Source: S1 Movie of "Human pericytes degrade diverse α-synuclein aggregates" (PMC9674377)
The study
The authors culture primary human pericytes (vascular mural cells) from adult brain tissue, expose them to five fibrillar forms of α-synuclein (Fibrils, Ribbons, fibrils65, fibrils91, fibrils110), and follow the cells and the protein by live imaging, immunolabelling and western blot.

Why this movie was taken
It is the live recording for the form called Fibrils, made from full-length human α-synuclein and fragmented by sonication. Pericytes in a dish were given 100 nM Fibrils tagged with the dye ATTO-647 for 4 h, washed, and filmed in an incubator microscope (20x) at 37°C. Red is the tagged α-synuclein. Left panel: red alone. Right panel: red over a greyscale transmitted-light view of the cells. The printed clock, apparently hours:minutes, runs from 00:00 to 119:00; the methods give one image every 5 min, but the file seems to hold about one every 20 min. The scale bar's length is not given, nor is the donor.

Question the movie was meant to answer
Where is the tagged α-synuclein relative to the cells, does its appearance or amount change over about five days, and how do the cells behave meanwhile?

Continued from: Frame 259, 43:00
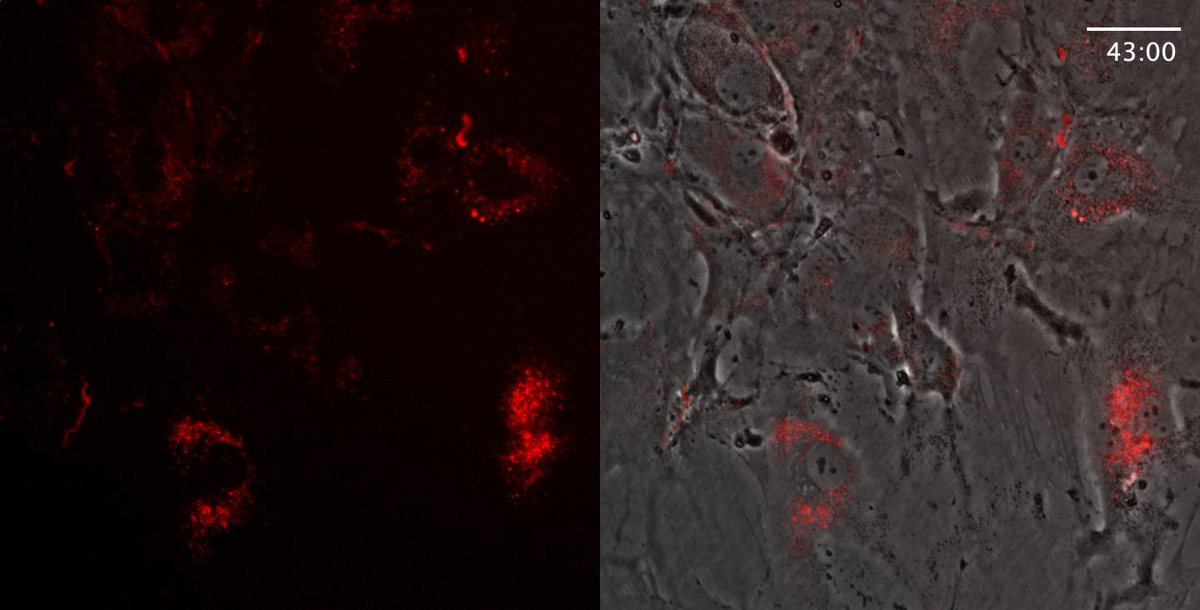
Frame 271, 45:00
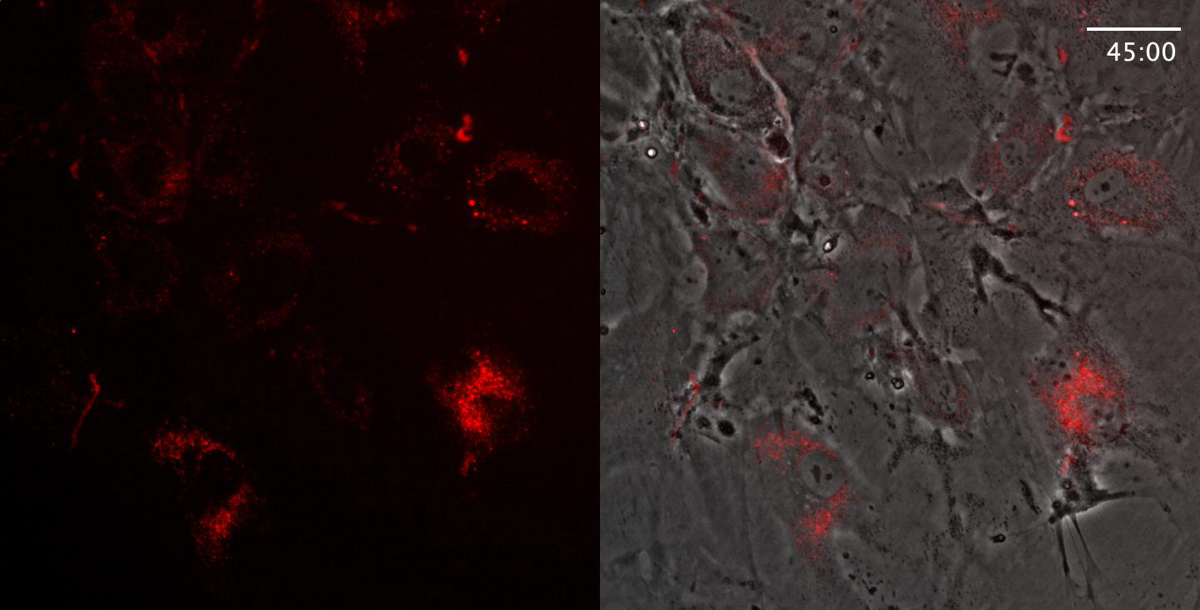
The heavily loaded pericyte material at the side of the field is migrating inward, carrying its α-synuclein with it. The two pools merge from a column into a crescent between 44:20 and 45:00, with one clear nucleus in its opening. In transmitted light two nuclei with nucleoli remain visible throughout, turning past each other inside a single granular outline. A few puncta stretch into a narrowing tail, where dark processes gather and straight threads appear at 44:40–45:00. These are probably retraction fibres left as adhesions release at the rear. One shared outline and one tail favour a single cell with two nuclei, though two tightly overlapping cells cannot be excluded without a membrane label.

The weakly labelled central cell that had become dark and ragged flattens again into an elongated cell with a visible nucleus. It did not divide, which favours reversible contraction over mitosis or lethal damage. The right-hand cell beside the recent daughter regains an even perinuclear ring as it moves slightly away, while the detached body bends into a hook between them, still bright and apparently not internalised.

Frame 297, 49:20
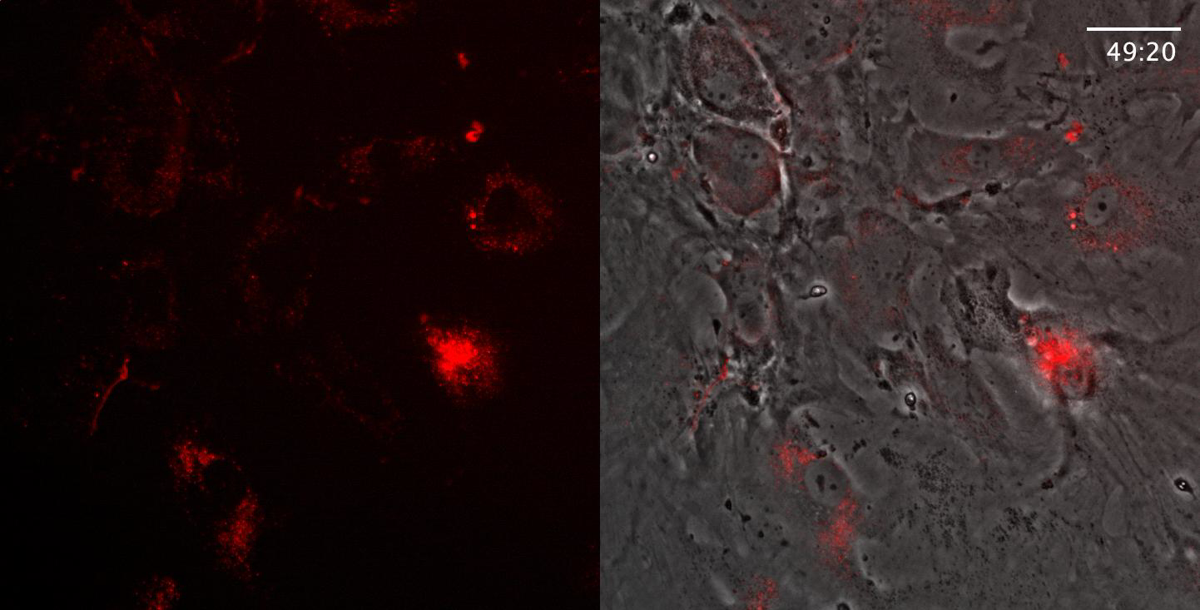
The heavily loaded pericyte is gathering its α-synuclein into one dense mass as its body shortens and thickens. The crescent is still open at 45:40. By 46:40 most puncta have shifted to the inner side of its outer nucleus, over and around the other, and they keep tightening into a bright core by 49:20, when the cell has a refractile edge. Retraction of its outer tail, followed by inward transport of vesicles, would produce this. The brightening therefore probably reflects crowding and greater cell thickness rather than added load. Early mitotic rounding is possible, but no division is visible. A dark, granular cell region now abuts its inner side; I see no clear transfer of label into it.

The daughter beside the hooked body stretches away, drawing its puncta into a band, while the body stays behind and compacts, further evidence that it was not internalised. The adjacent ring-bearing cell keeps its few coarse, bright puncta throughout, so these compartments are stable for hours. Another loaded cell enters from below, near the lowest loaded cell, whose two clusters remain separate.

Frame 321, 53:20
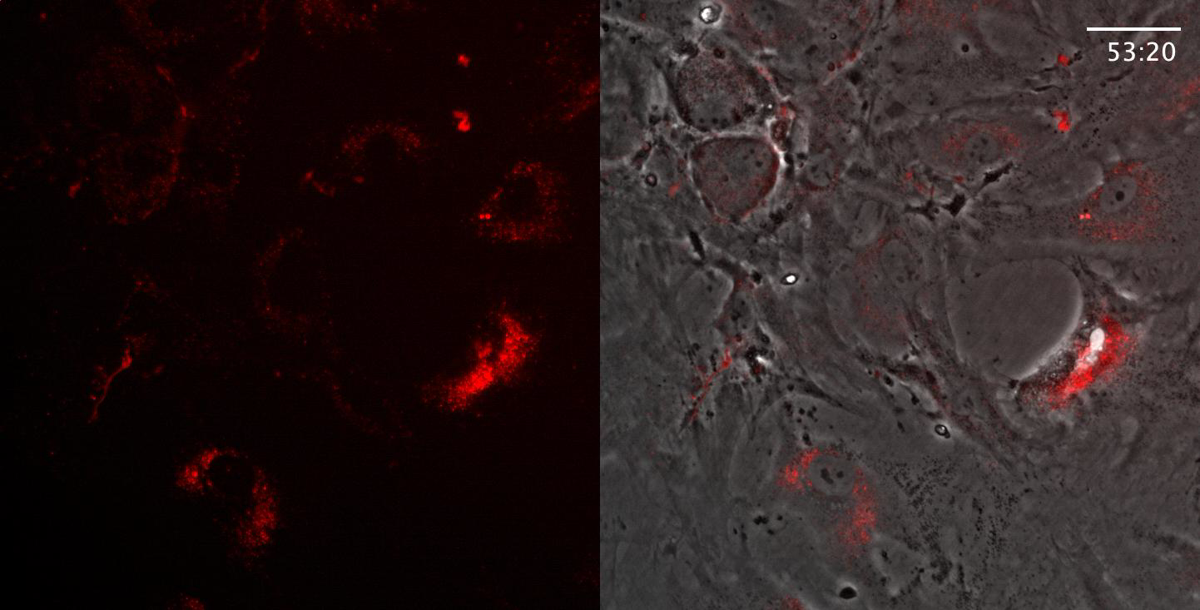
The heavily loaded pericyte first loosens its dense α-synuclein mass, then is pulled abruptly to one side. Its puncta spread around a clear nuclear space by 51:20, without division, which argues against the mitotic rounding suggested earlier. Refractile granules meanwhile appear where it meets the dark, granular cell region. Between 52:00 and 52:40 that region gives way to a smooth, rounded area, and the label is swept into a crescent along its edge. This is probably a gap opened by tension as adhesions failed, though a very thin lamella or giant vacuole could look similar. By 53:20 a bright refractile body sits against the crescent: perhaps the retracted granular region, or an injured or dying part. Whose it is, and whether the loaded cell is damaged, is unclear.

In the lowest loaded cell, the two clusters extend into an arch over one nucleus, supporting a single cell's vesicle pool. The compact detached body persists, and the neighbouring ring-bearing cell keeps two bright puncta, so neither shows rapid clearance.

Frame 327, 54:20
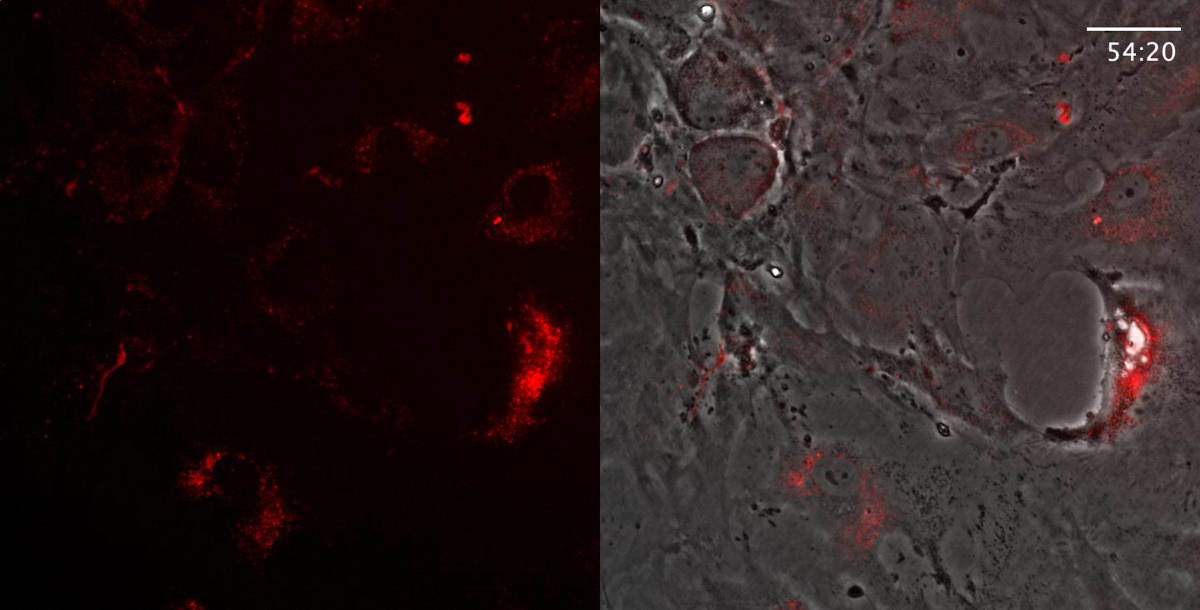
The heavily loaded pericyte keeps retracting to the side, and the smooth space beside it shifts the same way. The α-synuclein crescent swings from oblique to nearly upright but remains punctate, with a few clumps on its inner side, so the load is being displaced with the cell and not visibly released. The single refractile body against it becomes several rounded bright bodies by 54:20. These could be blebs, condensed cytoplasm or fragments of an injured cell, so damage is now more likely, though death is not shown.

On the opposite side, smooth round-edged lobes appear at the border by 54:00 and one covers part of the space by 54:20. These are probably lamellae from neighbouring pericytes closing the opening, which favours a gap in the sheet over the giant vacuole considered earlier.

The ring-bearing cell also has a rounded lamella beside it now. Its two bright puncta draw together and may touch, but fusion isn't resolved. The lowest loaded cell keeps its arch.

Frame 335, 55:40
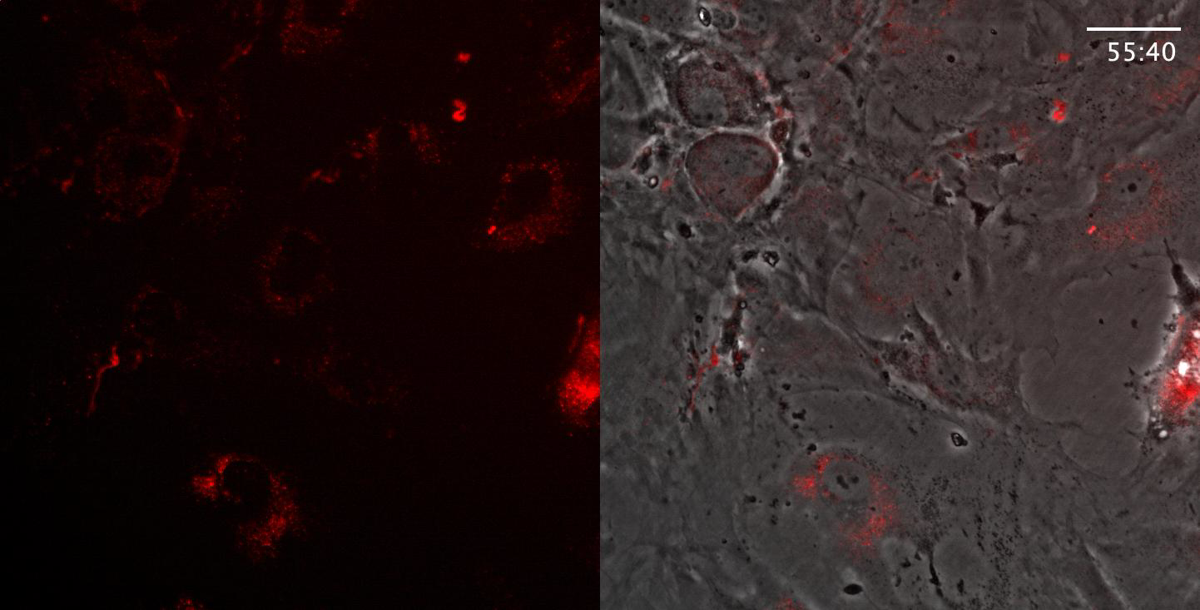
The heavily loaded pericyte keeps retracting and takes its α-synuclein with it. By 54:40 its lower end has pulled in to a short, dark foot. The crescent then shortens into a compact mass around the refractile bodies, and by 55:40 the cell is partly out of view, still held by a dark process at its upper end. Release of adhesions followed by actomyosin contraction probably drives this. No obvious trail of label remains on the vacated area, so the load was not spilled there, and the falling signal in the field reflects the cell leaving, not clearance. The refractile bodies merge and separate in appearance, which suggests blebbing or thick folded cytoplasm, but injury remains unproven.

Thin, scalloped lamellae advance into the space from several sides, strengthening the case for a gap in the sheet being resealed by neighbours.

The ring-bearing cell's two bright puncta are still distinguishable as a pair, so they are docked or adjacent, without evident fusion. In the lowest loaded cell, the arch draws closer around the nucleus.

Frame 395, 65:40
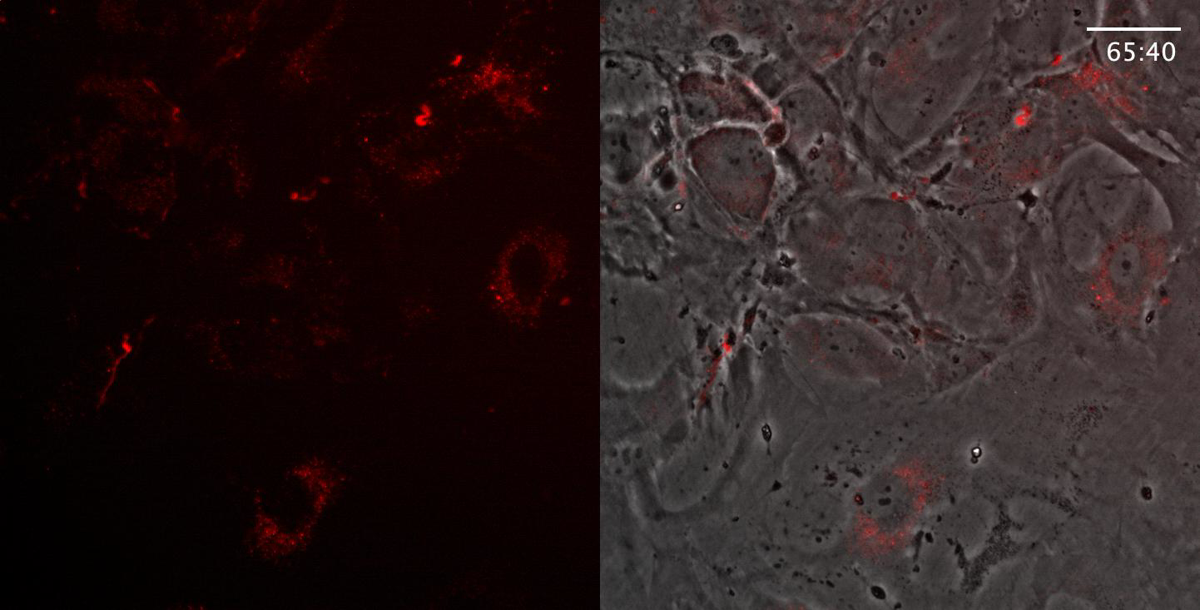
The pericytes have resealed the sheet after the heavily loaded cell pulled out. That cell is down to a tapered end at the field edge by 57:20 and gone by about 59:00, when continuous cell surface covers its site. Neighbours probably closed the gap by lamellipodial crawling. Its departure removes the brightest α-synuclein from view without any clearance. A small, dark, weakly labelled fragment is left where its upper tethering process had been from 56:20, probably torn off as the cell withdrew.

The ring-bearing cell moves into the resealed area beside this fragment, with no visible uptake. Its bright pair gives way to several smaller puncta by about 62:20, which argues against lasting fusion; separation, fission or focus could explain it.

In the lowest loaded cell, the arch closes into a ring by 59:00, then regathers toward opposite sides of the nucleus by 64:00, confirming one mobile pool. The hooked body stays bright and compact as another loaded cell migrates in near it, so label remains both in cells and in detached material.

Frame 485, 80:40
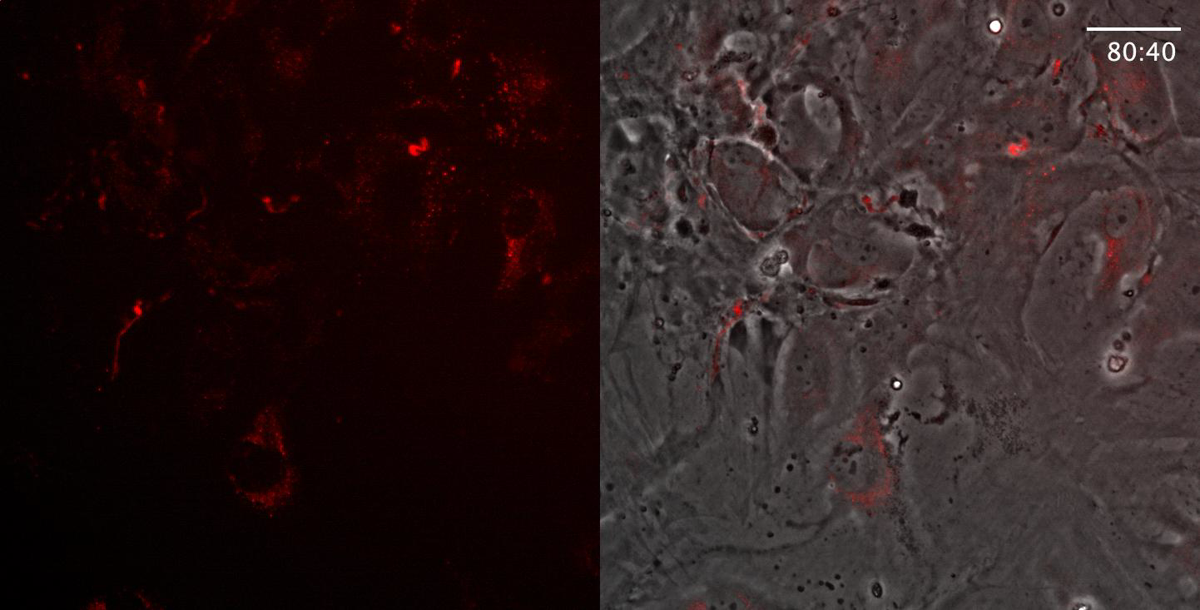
The pericytes are again repositioning their α-synuclein as they migrate, and puncta persist in them more than three days after washout. In the ring-bearing cell, label shifts gradually to one side of the nucleus, forming a compact cluster by 78:00 and a short streak by 80:40, while the rest of the ring becomes faint. Vesicle transport probably drives this, since its nucleus stays in place within a broad, spread cell; focus or some breakdown could add to the dimming. The lowest loaded cell moves toward the central cells, its two patches joining into a crescent and then a tapered cap.

The loaded cell near the hooked body contracts by 73:20, and a line of puncta links its area to that body at 73:20–75:40, then breaks up as the cell spreads again. This could be a thin process or the neighbouring daughter's own vesicles, so it does not show transfer. The hooked body remains compact and bright throughout, so detached label is also long-lived. A refractile body drifting in near the ring-bearing cell has no obvious label.

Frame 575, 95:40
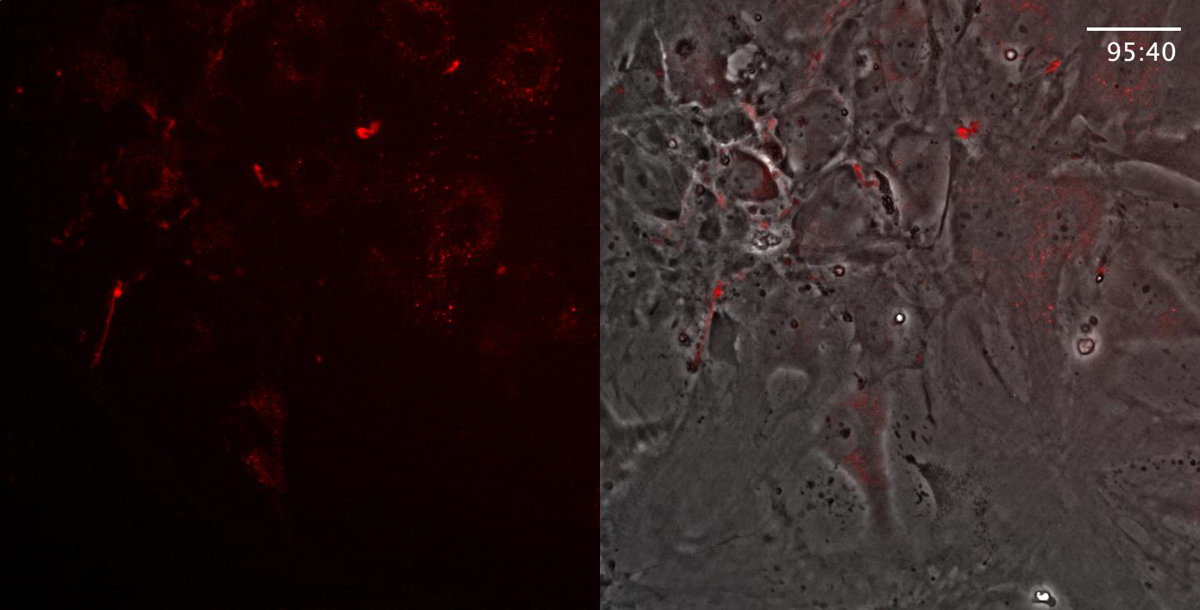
The ring-bearing pericyte reverses its one-sided packing. The α-synuclein streak below its nucleus at 80:40 opens into a perinuclear ring by 85:40–88:00, then loosens into a broad halo of fine puncta as the cell shifts toward the daughter beside the hooked body. Some of the ring's earlier fading was therefore redistribution or focus, not loss. Ring-cell and daughter puncta now adjoin between their nuclei; without visible membranes I can't assign each one or infer transfer.

The lowest loaded cell elongates into a tapered, sharp-edged body, splitting its label into patches above and below the nucleus. Its summed label falls by about a quarter although the cell narrows, so flattening does not explain it. The hooked body's total stays constant, which argues against bleaching and leaves breakdown or release as the likelier causes. Human brain pericytes are known to degrade such fibrils through lysosomes over days (PMC9569325).

On the left, a cell shrinks between about 80:40 and 85:40 into a dark, refractile-edged body and stays small for hours without dividing. It is the left-hand of the four central cells that were loaded at the start, still lying against the old dark debris, and its puncta had already faded. Its nucleus and nucleoli remain visible, so sustained contraction or injury is likelier than mitosis, and death isn't shown.

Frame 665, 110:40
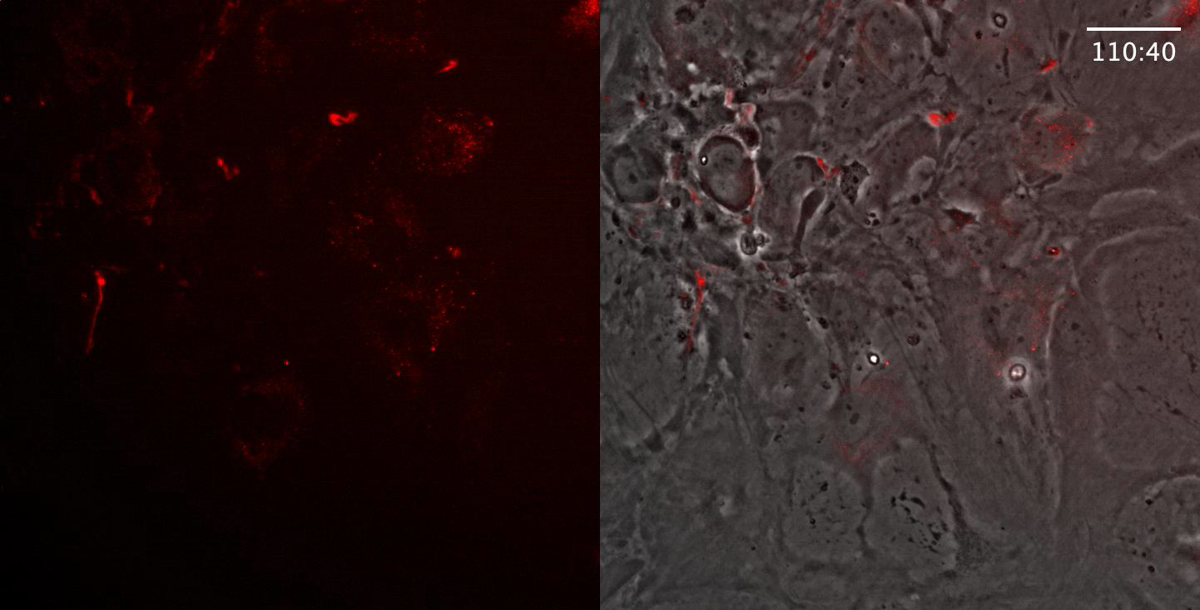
The pericytes sort two adjoining α-synuclein pools back to separate nuclei, so the mingling noted earlier looks like overlap, not transfer. The ring-bearing cell's halo and the neighbouring puncta form a loose column until about 103:20. By 105:40–108:00 there are two dim rings, each around a nucleus with nucleoli; by 110:40 both are patchy, the upper one especially faint.

A loaded cell from the upper right crawls in toward the hooked body, and its ring tightens into a brighter, compact patch under a rounded outline. Crowding in a contracting cell explains this better than new uptake. Another strongly labelled cell appears at the field corner by 110:40.

The lowest loaded cell broadens, and its two patches thin into a faint arc. Flattening now contributes, since its summed label falls only slightly, whereas the earlier loss while it was narrow needs breakdown or release. The hooked body stays bright, so the most lasting labelled material here is apparently extracellular. The shrunken left-hand cell partly re-expands by 107:40–110:40, its nucleus and nucleoli still clear, so its contraction was at least partly reversible and the case for lethal injury is weaker.

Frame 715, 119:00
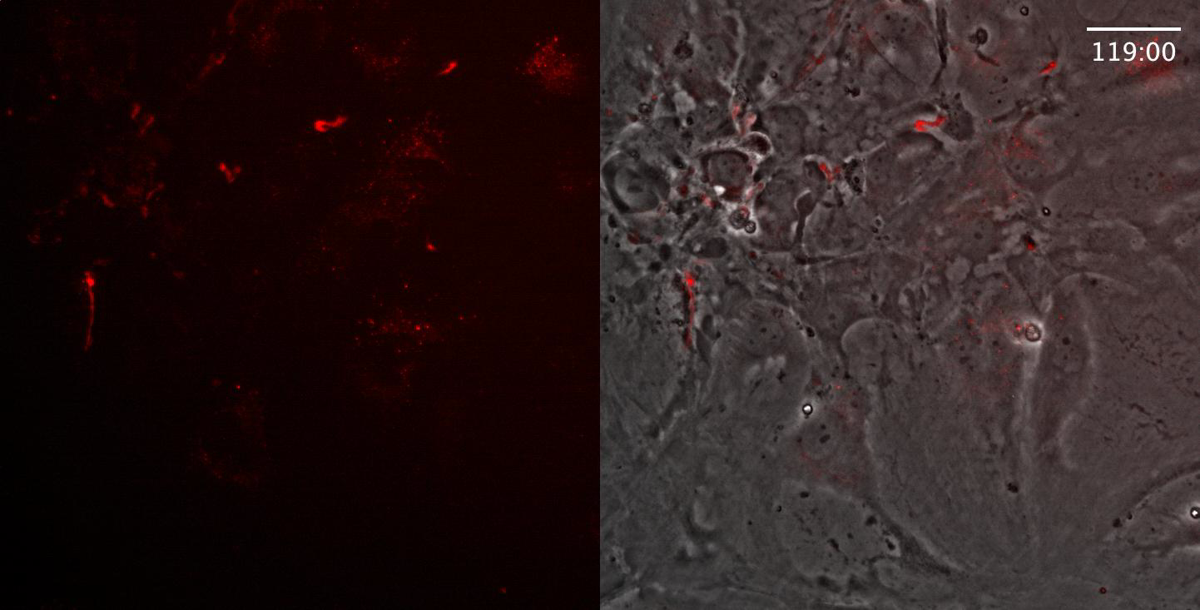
The pericytes end five days of filming still carrying α-synuclein puncta, but most pools in view are faint and spread out. The cell that had tightened under a rounded outline opens its patch into a perinuclear ring by 113:20–114:40, then disperses it as a diffuse halo, so that crowding was reversible. The corner cell crawls inward and its bright cluster loosens into separate puncta by 119:00. The lowest loaded cell shifts sideways, leaving only a faint, broken arc around its nucleus.

That cell has not been seen to divide, yet its summed label is now about a sixth of its 04:00–08:00 peak, and less than half of its value at 00:00. The hooked body lengthens beside dark granular material but keeps a constant total from about 25 h onward, as does the streak at the left from about 66 h, so bleaching or a failing lamp cannot explain the loss. Breakdown, release or loss of the dye from the protein must contribute, beside the dilution by division, spreading and emigration seen earlier; the dye cannot tell these apart. The left-hand cell contracts again by 119:00, with a bright granule at its edge but nucleoli still visible, so injury is possible and death is not shown. Nearby pericytes keep moving and remain well spread.

